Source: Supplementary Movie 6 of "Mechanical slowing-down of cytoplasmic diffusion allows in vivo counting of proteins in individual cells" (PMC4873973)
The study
The authors build a microfluidic device (MACS) in which a flexible PDMS membrane, pushed down by air pressure, traps and presses live Escherichia coli against a glass coverslip. They test whether this helps in measuring scarce proteins in single cells, and apply it to SprE (RssB), an adapter protein that controls the stress regulator RpoS.

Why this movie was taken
It is part of the characterization of the method; intensity-time traces were taken from it. The E. coli express SprE fused to the fluorescent protein mNeonGreen from its native chromosomal locus and are pressed at a valve pressure of 20 psi. Bright signal reports SprE-mNeonGreen, plus any cell autofluorescence and camera noise. Imaging is HILO (inclined laser sheet), 30 ms exposure, effective magnification 250×, single grey-scale panel, played in real time. The exact frame interval is not stated; there is no printed clock or scale bar. The green strip at the right edge is not explained.

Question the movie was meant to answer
How is the SprE-mNeonGreen signal distributed in a pressed cell, and how do its position and brightness behave over time?

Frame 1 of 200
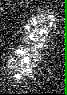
The movie looks into a single E. coli, or possibly two daughters end to end, pressed flat against the coverslip so that the scarce protein SprE stays near the focal plane. From other work, SprE (RssB) is an adapter: it binds the stress sigma factor RpoS and hands it to the ClpXP protease, keeping RpoS low in growing cells; during several stresses, anti-adapters occupy SprE and RpoS accumulates (PMC10957080, PMC7226468). SprE is thought to be reused after each delivery, so a small pool suffices. The experiment asks where that pool sits, and whether its fluorescence persists, moves or disappears under continued illumination.

At the start, SprE-mNeonGreen is detectable through much of the elongated cell body, above the grainy background outside it. The signal is patchy, with brighter clusters in both halves and no single dominant focus at a pole or midcell. A dimmer, narrower region between the halves could be a division site, but the outline is too noisy to be sure. This fits a modest number of molecules spread through the cytoplasm. Pressing should help them register as patches within 30 ms, because compression slows cytoplasmic diffusion markedly in E. coli (PMC6200837); binding to a larger partner is not required. Autofluorescence and camera noise also contribute, so one frame cannot show which patches are real molecules; persistence and abrupt, stepwise loss would help tell.

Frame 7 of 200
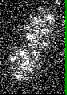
Part of the SprE pool already stays put while the rest flickers. A compact patch near one pole keeps the same place and nearly the same brightness in all seven exposures, so it is not camera noise. On the edge of the other half, signal close to that half's pole also recurs at one place throughout. A neighbouring spot on the same edge, farther from the pole, flickers over the first four exposures and then goes dark. These are two sites, so the change between them need not be one molecule moving.

Such sharp, fixed signal could be SprE held on a large partner such as ClpXP. But pressing alone slows cytoplasmic diffusion in E. coli (PMC6200837), so an unbound molecule may also blur less in 30 ms than it would in a free cell. Locally concentrated autofluorescence is not excluded. The indentation between the halves also persists, strengthening the case for a division site.

Both halves are dimmer by frame 7, the whole cell by nearly a fifth. Early mNeonGreen bleaching is probable, but frame-to-frame flicker is nearly as large, and no clear single-step loss is resolved.

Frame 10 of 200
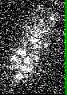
Part of the SprE-mNeonGreen pool looks slow or held in place, at more sites than before. Four patches keep roughly the same positions through frames 7–10: one near each pole, one at the side of the half that is now brighter, and one in that half beside the narrowing. Between them, the signal in the cell interior and next to the narrowing in the other half keeps changing, as expected for mobile or blinking molecules plus noise.

A small fusion diffusing freely would not return to the same spots in successive exposures. Two things could hold it: the pressing, which slows cytoplasmic diffusion, or binding to larger partners, possibly RpoS-ClpXP assemblies. Position alone does not separate them. Fixed autofluorescence or uneven cytoplasm could look the same, and only abrupt, irreversible loss of a patch would favour single mNeonGreen molecules.

The brighter half regains most of its starting brightness, so its dip at frame 7 was probably flicker. The other half stays below its starting level, and no bleaching step is evident here.

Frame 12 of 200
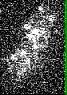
The SprE-mNeonGreen pool keeps redistributing around a few slow sites, and one of those sites now loses most of its signal. The patch near the pole of the previously brighter half holds through the first two exposures, then drops to a faint cluster in the third. A single mNeonGreen bleaching or blinking off, or SprE leaving a bound partner, could each cause this; only continued darkness would favour bleaching. The patches at that half's side and beside the narrowing remain, as does a weaker one near the opposite pole.

Meanwhile the other half becomes the brighter one, with a broad central cluster and two compact spots, at its side and near its pole, each seen in two successive exposures. A streak briefly spans one side of the narrowing, so SprE may still pass between the halves if their cytoplasm is continuous. But one exposure cannot show transfer, and the brightness swap could be mobile molecules plus flicker.

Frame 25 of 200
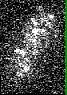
The SprE-mNeonGreen pool now sorts into steady sites and flickering ones, both at fixed places. The steadiest are the patch beside the narrowing in one half and a patch near the other half's pole, each lit in every exposure with little change in brightness. The central cluster in that other half recurs too, with changing shape. Such persistence fits SprE that hardly moves in the pressed cytoplasm, or that sits on a slow partner; cellular autofluorescence could contribute.

Other sites switch on and off without moving. The compact spot at the far pole of the initially brighter half fades at frame 13 and is bright again at 22–23. A spot at the side of the other half lights for about six exposures, frames 13–18, and then goes dark. Blinking of one held mNeonGreen, or separate visits to the same place, would both fit.

The polar patch that dropped at frame 12 stays at roughly a third of its former brightness. Signal slightly nearer midcell belongs to a neighbouring site that was already lit, so it is not a recovery. This sustained loss begins to favour bleaching of one fluorophore, although a long dark state is possible. The whole cell has dimmed only slightly.

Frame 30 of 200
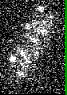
A few SprE-mNeonGreen molecules light up at or near the cell periphery while the interior sites hold. At the side of the half opposite the central cluster, a compact spot brightens at frame 27, weakens by 29, then returns at nearly the same place at 30, brighter than most of the cell. Dimming followed by return argues against permanent bleaching; blinking of one held mNeonGreen, or separate molecules visiting the same site, fits better. At the far pole of the other half, the spot seen at frames 12 and 22–23 sharpens again and is brightest in the final two exposures. Its return to the same place suggests a molecule kept there, by the pressed cytoplasm or by a bulky partner. Neither frame-to-frame path shows where these molecules came from.

The central cluster now resolves into two recurring patches, and the patch beside the narrowing remains, so the interior is not freely mixing, though autofluorescence could still contribute. The half with the central cluster ends about 15% dimmer than it began; whether this lasts cannot be told yet.

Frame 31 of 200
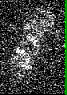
Several SprE-mNeonGreen sites go dark within this single frame step, and the cell's signal falls by about a quarter. The compact spot at the side of one half falls to weak speckle, the spot at the other half's far pole drops almost to background, and one of that half's two central patches, lit in nearly every earlier exposure, disappears. Patches elsewhere stay bright, including the one beside the narrowing, so a general dip in illumination is unlikely to explain it all. Each loss could be mNeonGreen blinking or bleaching, or SprE being released and blurring into the cytoplasm. Both peripheral spots have gone dark and returned before, so blinking or repeated visits fit them well; for the central patch, only continued darkness would favour bleaching.

In the half that lost its side spot, the inner patch nearer the narrowing broadens toward that side, and signal gathers on the opposite side, closer to the pole. A released molecule could have moved inward, but the inner patch was already present, so no path can be assigned. Signal beside the narrowing persists as two adjoining clusters, while the other half's interior becomes more diffuse.

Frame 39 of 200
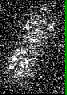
SprE-mNeonGreen sites now end in different ways. At the side of the half that lost its spot, signal returns almost at once, flickers, and ends as two compact spots along that edge; blinking of held molecules or repeated visits would both fit. The other half's far-pole spot comes back only weakly.

On the shoulder of that pole, a site lit in nearly every exposure since the start peaks at frames 33–35, then drops to background in one frame and stays dark through 39. Such a step is what one bleaching mNeonGreen should give, although a long dark state or departure is not excluded. A second spot on the same edge, slightly farther from the pole, lights while the first is still on, so at least two molecules are likely there; it weakens but remains. The central patch that vanished at frame 31 also stays dark.

The patch beside the narrowing in the half with the side spots holds throughout, while its counterpart flickers. The half that lost two sites is now about a quarter dimmer than over frames 21–30, and the other half has changed little, so lasting loss of fluorophores has probably begun.

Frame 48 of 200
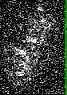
The slow SprE-mNeonGreen sites on either side of the narrowing hold. Both are sharp and recur in nearly every exposure here, changing shape but barely moving. A patch near the pole of the half with the flickering side spots also recurs, more variably. Such stability suggests SprE that is immobilised, either by the pressed cytoplasm or on bulky partners; no DNA or partner marker tests which, and fixed autofluorescence remains possible.

The cell edge behaves differently. The paired side spots weaken, one of them stays dark from frame 45, and the other flares at 46–47 and is gone at 48. The opposite pole's spot goes dark and returns twice, ending bright. Repeated visits by mobile SprE or mNeonGreen blinking fit these returns better than permanent bleaching. A site on the other edge of that half, intermittent since the start, goes dark at frame 41 and stays dark, joining the shoulder site and the central patch, which have not relit. The cell as a whole keeps dimming slowly, which supports gradual bleaching underneath the blinking.

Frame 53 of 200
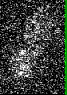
The two slow SprE-mNeonGreen sites flanking the narrowing now behave differently, so they probably hold different molecules. The site in the half with the flickering side spots stays in place through every exposure. It broadens and brightens midway, then shrinks to a compact cluster. Its counterpart across the narrowing brightens and splits in two, spreads out, briefly tightens to one spot, and in the last exposure falls to weak, scattered signal. Blinking, bleaching or release of SprE could each cause that drop, and one dark exposure cannot separate them.

Near the pole of the half that kept its site, signal recurs with changing shape and ends as a bright pair of adjoining patches. A weaker site along that half's side lasts about three exposures, then becomes indistinct. The far pole's spot goes dark for one exposure, returns, then ends diffuse, which again favours blinking or repeated visits over permanent bleaching. No step at a single site is yet lasting within this short interval, but the whole cell is now more than a third dimmer than at the start, so part of the fluorophore pool has probably bleached.

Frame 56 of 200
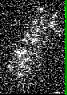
SprE-mNeonGreen reappears beside the narrowing in the half where it had scattered, so the loss there was a single dark exposure and not bleaching. Signal returns at frame 54 at the same place, tightens into a bright cluster, and stays to the end. A gap this brief with no change of position fits blinking of a held mNeonGreen better than release and recapture, though neither can be excluded; the protein is known to switch between bright and dark states (PMC6031688). Its counterpart across the narrowing never goes dark and only broadens, which again suggests two independently held molecules, or small groups of them.

Of the bright pair near that half's pole, the inner patch thins early, while the outer one persists. A patch at the same half's side appears late and lasts two exposures. In the other half, a side spot also lasts two exposures, ending more elongated, and the far-pole spot returns at the end. Peripheral sites therefore still switch on and off, and no further site is clearly lost in these few frames.

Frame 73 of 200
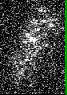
The longest-lived SprE-mNeonGreen site, beside the narrowing in the half with the flickering side spots, goes dark. It has been lit in nearly every exposure since the start, at one place and nearly one brightness, and falls to background in a single step between frames 72 and 73. Its counterpart across the narrowing holds and ends as the brightest patch in the cell, so a general fall in illumination is unlikely. Full loss in one frame weakens fixed autofluorescence as the source and fits one or very few fluorophores; bleaching is likely after such steady emission, but only continued darkness can separate it from blinking or release.

Two other sites in the same half, one adjoining this and one farther inside, also go dark at about frames 70–71, so that half ends dimmer and more diffuse. Midway, a bright cluster forms nearer its pole but disperses by the next frame shown, probably neighbouring molecules lit at once. In the other half, the side and far-pole spots keep weakening and returning close to the same places. The cell as a whole stays well below its starting brightness, so lasting loss is now clear.

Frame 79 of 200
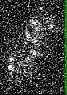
The SprE-mNeonGreen site that went dark beside the narrowing stays dark in every exposure here, after nearly unbroken light for 72 frames, so bleaching of its fluorophore is now the likeliest cause. A different site lights up in the same half: also beside the narrowing, but on the opposite side of the cell, about three spot widths away. It is bright at frame 75, dark at 76 and bright again at 77–79, always at one position. Weak signal had recurred there earlier, so a blinking molecule held in place fits better than recapture at the old site.

Across the narrowing, the brightest cluster changes shape but keeps its place and most of its brightness. Its half's side and far-pole spots still flicker close to the same places.

In the half that lost its long-lived site, a patch near the pole that had been steady for most of the movie disappears at frame 79. In that same exposure a bright, compact spot appears at the side, with a fainter one beside it nearer the narrowing. The side position was lit before, at frames 13–18 and 46–47, so blinking or a return to the same place fits, and no incoming path is visible. The whole cell now has little more than half its starting brightness.

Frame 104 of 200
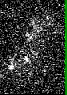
One edge site now holds SprE-mNeonGreen steadily while the other half loses its brightest sites. In the half with the flickering side spots, the side spot is dark at frames 80–85, then returns at the same place and stays bright in almost every exposure to 104. An inner site brightens at about the same time and flickers on. It lies farther from the division site than the spot lit at 77–79 and had been lit, more weakly, since early on; it is a separate site, not one assembly moving. The long-lived site lost at frame 73 stays dark.

The other half goes the opposite way. Its patch beside the narrowing blinks off at frame 86, is bright again at 89–95, then drops to background in one step at 96 and does not return. The far-pole spot, which had flickered for most of the movie, ends at frame 98. The side spot is bright through 100 and then fades. Abrupt losses after long emission at a fixed place fit single mNeonGreen molecules bleaching, though release of SprE could look alike. Neither loss is matched by a new bright spot nearby.

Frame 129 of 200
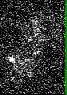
A slow SprE-mNeonGreen site now dominates the half with the flickering side spots. Its inner site keeps nearly the same place, peaks at frame 121 beside a second patch, weakens at 125–126 and is lit again by 127. Such stability fits SprE held by the pressed cytoplasm or on a bulky partner, with flicker from mNeonGreen blinking.

The side spot that had been steady goes dark at about 110, is bright again at 116–119 and 122–123, and then stays dark from 124. It is therefore intermittent before it ends. At frames 128–129 a bright compact spot sits on the same edge, closer to the narrowing, at a position that had also flared at frame 30. That earlier use makes a molecule held there and blinking more likely than one moving in from elsewhere, but no path is visible.

In the other half, a site beside the narrowing flares at 109–110 and falls away at 111. Signal is otherwise mostly diffuse, with brief clusters. A spot on the shoulder of the pole lights around 114–125; the far-pole site itself stays dark. Both halves have fewer lit molecules, but such bright late spots show that bleaching is incomplete.

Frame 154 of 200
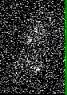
The lit SprE-mNeonGreen pool is shrinking, so the movie increasingly shows isolated flashes rather than a filled cytoplasm. The whole cell now has about a third of its starting signal, falling to less than that by frame 154, as expected when bleaching gradually removes fluorophores. Flicker is still too large to count the remaining steps.

In the half with the flickering side spots, the bright edge spot collapses by frames 131–132 while two adjoining inner sites light together. Both inner sites had been lit before at these places, so blinking of separate held molecules explains this better than one molecule moving inward. They weaken, one tightens and brightens again at 143–146, and a faint spot revisits the old edge position at about 150. By frame 154 the brightest signal lies toward the opposite side, so no site stays lit throughout.

Across the narrowing, a side spot recurs close to one position, consistent with SprE held there and blinking. A compact spot nearer that half's pole lights for about three exposures, frames 148–150, at a place also lit earlier, and is weak by 151. That resembles a blink of a held molecule or a brief stop.

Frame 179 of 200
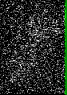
The SprE-mNeonGreen pool is now sparse enough that single sites stand out before the cell falls back to faint, diffuse signal. Near the pole of one half, a spot lights up at frame 158, weakens by 162, then flares at the same place at 166–168, among the brightest spots in this interval, before disappearing by 171. This is also where a spot lit at 148–150, so a held mNeonGreen that blinks is the simplest reading; repeated visits of SprE to one partner would look the same. A weaker inner spot also recurs at one position in the same half.

In the other half, a central site that has been lit for most of the movie is still on at frame 166 and dark at 167, while the spot across the cell flares, so a general drop in illumination is unlikely. It stays dark to 179, which fits bleaching of one of the last long-lived fluorophores. A compact spot farther toward that half's pole and side holds from about 170 to 178, then is dark at 179. Neither half then has a dominant site, and the cell is at about a quarter of its starting brightness, which supports gradual bleaching with blinking on top.

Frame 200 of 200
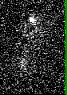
One site toward a pole keeps regaining SprE-mNeonGreen signal, and the movie ends with a bright hold there, so the dim state at frame 179 was not the end of the lit pool. A spot forms by frames 181–183, is bright at 185–187, is lost into speckle by 189, and comes back at 194. It is strongly lit at 195–196, weakens, and is bright again at 200, always at nearly the same place. The peaks are similar in height, so the last one needs no extra gathering of molecules. A second position about one spot width away lights with it from 195, so two neighbouring held molecules are possible. Since the place has switched off and on several times, a held mNeonGreen that blinks fits well, and SprE repeatedly caught on a fixed partner is the alternative.

In the other half, a central site is compact at 183, thins at 186–189, then returns at its old place from 195 to 200. The faint haze elsewhere fits mobile SprE plus autofluorescence.

The cell remains at about a quarter of its starting brightness, so most fluorophores are probably bleached and a few blinking ones remain. Position alone cannot identify what holds them.

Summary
SprE delivers RpoS to ClpXP and is thought to be reused, so a small pool is enough; this is known from other work. Here one pressed E. coli, or two unseparated daughters, shows SprE-mNeonGreen as a patchy, low-copy pool on both sides of a narrowing. Many spots lie at fixed places: most flicker on and off without moving, over a fainter diffuse signal. Fluorescence falls from the first frames, by half in about 80 frames and to about a quarter by the end. The display clips the brightest pixels, so the early level is if anything underestimated.

Much of the loss comes in single-frame steps at individual sites, lasting to the end: a central patch (frame 31), one on the shoulder of a pole (36), the long-lived one beside the narrowing (73), its counterpart (96), the far-pole spot (98), a side spot (124) and an inner one (167). After about frame 154 only a few sites blink over weak haze, and frame 200 ends with one bright. Elapsed time is uncertain because the frame interval is not given.

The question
SprE-mNeonGreen is spread through both halves with no dominant focus. Its spots hardly move: about 40% have a spot within half a spot width ten frames later, against 3% expected by chance. Brightness flickers reversibly at fixed sites (far pole, frames 30–97; one polar-side site, 148–200) and also drops irreversibly in steps at others. This fits single or few fluorophores that blink and bleach while their carriers stay put. Compression is known to slow cytoplasmic diffusion in E. coli (PMC6200837), and mNeonGreen switches between bright and dark states (PMC6031688), so neither stillness nor flicker alone shows binding. The movie does not show a molecule's path, a binding partner or an exact copy number; calibrated intensity-time traces could give the number.

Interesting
First, SprE looks stiller than pressing alone predicts. In the companion movie of mEos2 in a pressed cell, only 11% of spots recur in place after ten frames, near the 7% expected by chance; mEos2 on an agar pad gives mostly smeared signal. SprE may sit on larger partners, perhaps ClpXP. Confidence is low to moderate, since the fluorophores blink differently and frame intervals may differ. Pressed cells with free mNeonGreen, and SprE mutants unable to bind RpoS or ClpX, would test it.

Second, sites flicker independently: one beside the narrowing blinks off at frame 53 while its counterpart stays lit, and the two end 23 frames apart. This points to separate molecules rather than a change in illumination. Confidence is moderate. Fixed cells at the same laser power would show how much is blinking.

Third, the site lit at frame 200 reaches similar peaks at 185 and 195–196. One blinking molecule, or two neighbours, is enough; a cluster is not needed. Confidence is moderate. Calibration against immobilised single mNeonGreen, and unlabelled pressed cells, would separate these from autofluorescence.

